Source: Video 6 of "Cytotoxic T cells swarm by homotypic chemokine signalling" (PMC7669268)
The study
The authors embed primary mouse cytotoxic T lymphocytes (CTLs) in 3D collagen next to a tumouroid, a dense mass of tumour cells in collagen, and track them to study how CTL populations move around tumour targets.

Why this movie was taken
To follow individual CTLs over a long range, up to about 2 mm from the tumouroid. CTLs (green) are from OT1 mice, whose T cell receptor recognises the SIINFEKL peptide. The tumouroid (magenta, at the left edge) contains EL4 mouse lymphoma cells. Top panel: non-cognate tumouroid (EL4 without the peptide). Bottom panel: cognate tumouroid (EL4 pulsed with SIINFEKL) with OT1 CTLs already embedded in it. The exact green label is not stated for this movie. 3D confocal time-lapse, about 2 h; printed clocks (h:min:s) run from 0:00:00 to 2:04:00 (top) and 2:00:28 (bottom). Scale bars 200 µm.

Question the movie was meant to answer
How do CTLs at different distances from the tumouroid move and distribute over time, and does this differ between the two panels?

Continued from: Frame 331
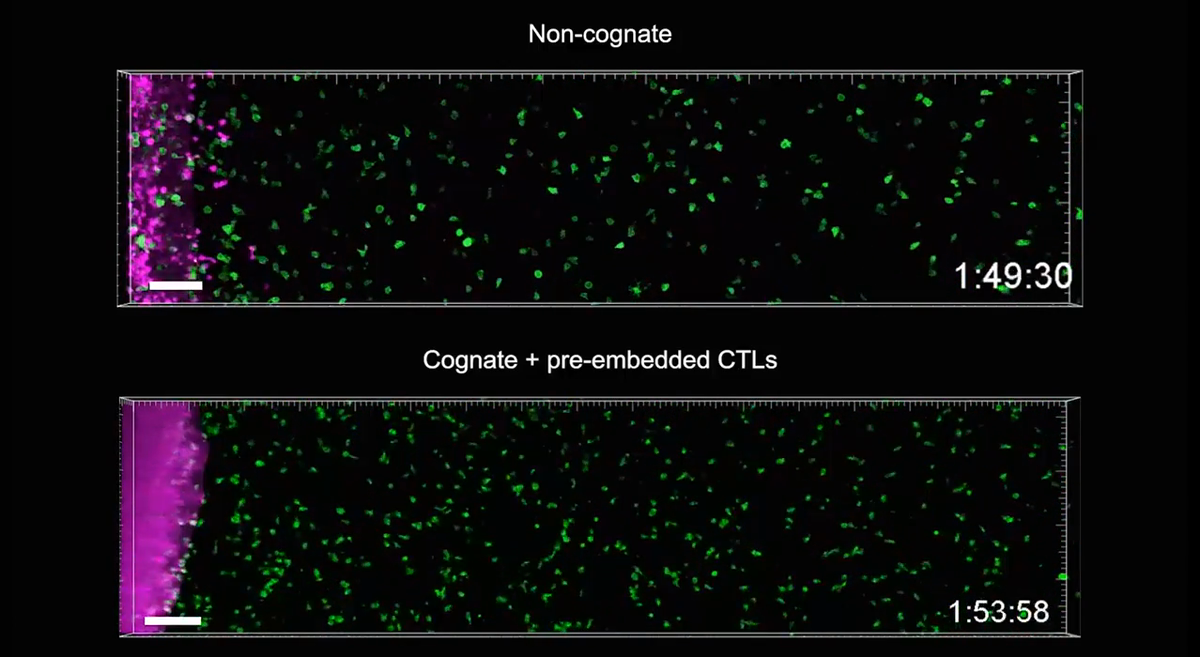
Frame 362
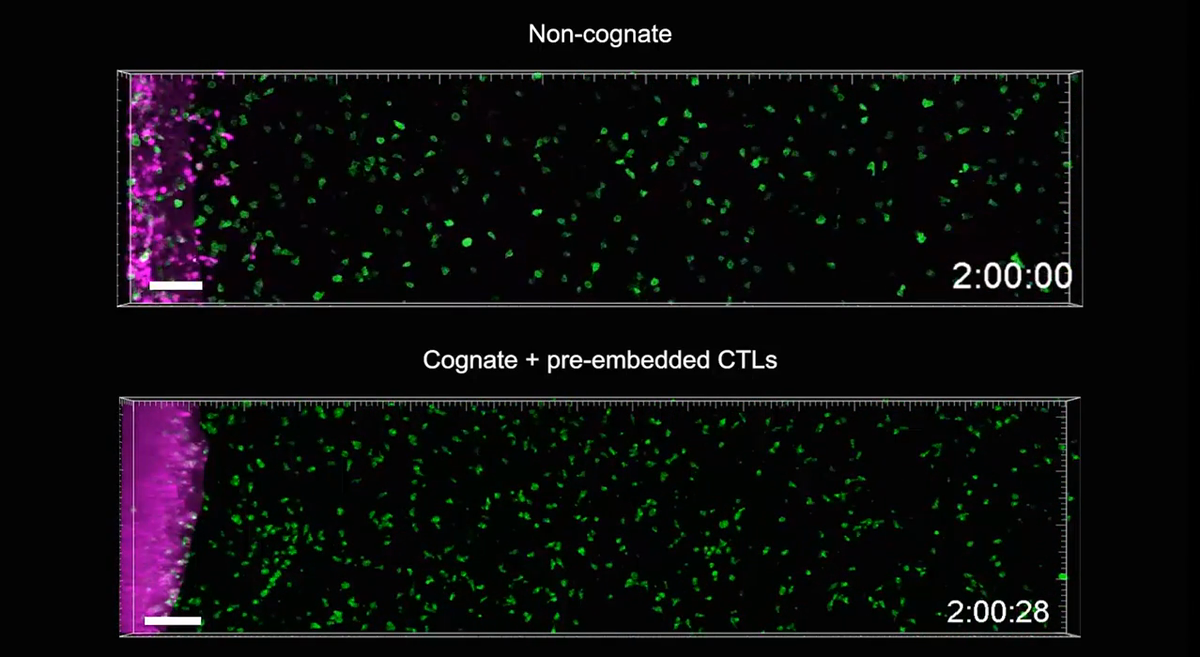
CTLs in the cognate gel are now gathered and aligned close to the tumouroid. Roughly 250-350 µm from the lower border, the short slanting row seen at 1:53:58 lengthens to some 150-200 µm and lasts to the last new image, with more cells gathered just above it. Counts 150-400 µm from the border are now about 40% above their start. Shared collagen paths probably align the cells, while earlier recruitment could have supplied them; the gel beside the upper border is not similarly enriched, so matrix or local signal also matters. A weak inward drift continues beyond 0.8 mm, and the farther row has loosened.

CTL foci persist along the cognate border without a further gain. The last cognate image is then held, so its stillness is not arrest.

In the non-cognate gel, neighbours keep exchanging without net direction. One product of the recent division stays near its origin from about 1:55:00, and its likely sister has moved off. A large round CTL about 1 mm out remains in place. The outlying EL4 cell at the lower edge is still visible.

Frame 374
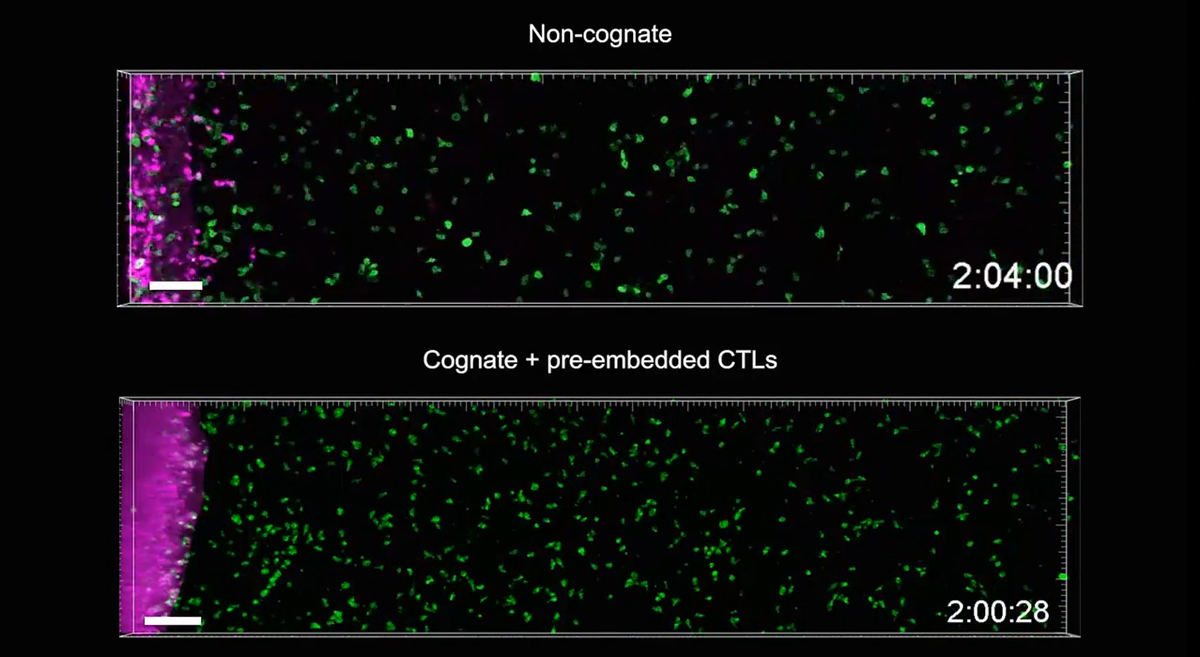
CTLs in the non-cognate gel keep searching to the end of the movie, still meeting and separating without antigen or shared direction. Roughly 700 µm from that tumouroid, a few neighbours draw into a small group by about 2:03:00 and remain close at 2:04:00. No EL4 signal lies there, so chance meeting, shared collagen paths or weak adhesion again fit best. The round CTL about 1 mm out and the far-half cell left after division stay in place while their neighbours crawl; the latter changes outline, so it is alive. The outlying EL4 cell at the lower edge remains visible.

The cognate image is still held, so it adds no evidence. Over two hours, both populations stayed motile, but only the cognate gel developed directed migration, which swept outward from the tumouroid and left more CTLs at and near its border. Activated CTLs are known to secrete chemokines such as CCL3 and CCL4, which could carry such a signal, although no chemokine is imaged here.

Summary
CTLs crawl through collagen by rapid shape change, and this basal search needs no antigen. In the non-cognate gel it stays undirected for two hours: cells meet, form rows and clusters (19:30-21:00, 1:23:00-1:24:30) and part within minutes. Some leave EL4 cells again, although round bodies carrying both signals stay at the upper edge for over half an hour. There are no clear signs of killing.

In the cognate gel, a wave of inward migration spreads outward. CTLs within 400-800 µm stream toward the tumouroid in the first minutes, those around 1-1.6 mm at 20-30 min, those at 1.6-2.6 mm at 30-60 min, and those at the far end after about an hour. At the wave, some 70-80% of moving cells head inward, drifting at 4-7 µm/min; the wave itself advances at roughly 40 µm/min, several times crawling speed. Behind it direction fades and CTLs slow. CTL foci at the border rise by about half by 50 min, then fluctuate. From about 80 min, CTLs also become more numerous in the gel 150-400 µm away.

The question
The movie answers much of this. Distance sets when cognate CTLs respond: near cells first, far cells later. Between the first and last ten minutes or less, CTL number 150-400 µm from the border rises by about half in the cognate gel and about a quarter in the noisier control, while the farthest cognate zone loses about 14% and the control zone none. A diffusible attractant, probably chemokine from SIINFEKL-activated embedded CTLs, is the likeliest cause, with antigen-driven arrest at the border. Relay is possible: in neutrophil swarming, responding cells that emit more attractant can drive fast waves with steep gradients (PMC7781602). The timing here does not distinguish relay from diffusion that began before imaging. Neither chemokine nor activation is imaged, and the panels differ in CTL density, peptide and embedded CTLs together. By the printed scale bars the gels span over 3 mm, more than the stated 2 mm, so absolute distances and speeds are less certain than the order of events.

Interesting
1. The signal outruns the cells and leaves slower, less directed CTLs behind. Loss of the gradient, receptor desensitisation or activation could each explain this. CCR5-deficient CTLs, blockade of CCL3/CCL4, and a secretion-blocked responder population would separate relay from diffusion. I am confident of the wave, not of its mechanism.

2. Some still CTLs in the non-cognate gel are dividing. Three smooth, rounded cells lengthen, pinch and become two (about 3:30-16:00, 29:30-51:00 and 1:42:30-1:49:30). I am fairly confident, especially for the first, whose daughters crawl apart. A chromatin label would confirm it.

3. The non-cognate tumouroid's EL4 signal becomes sparser, mostly in the first hour, while more EL4 signal appears outside its edge. Dispersal, bleaching, depth shifts or antigen-independent death could contribute. Tracking EL4 nuclei with a death dye, with and without CTLs, would test this.

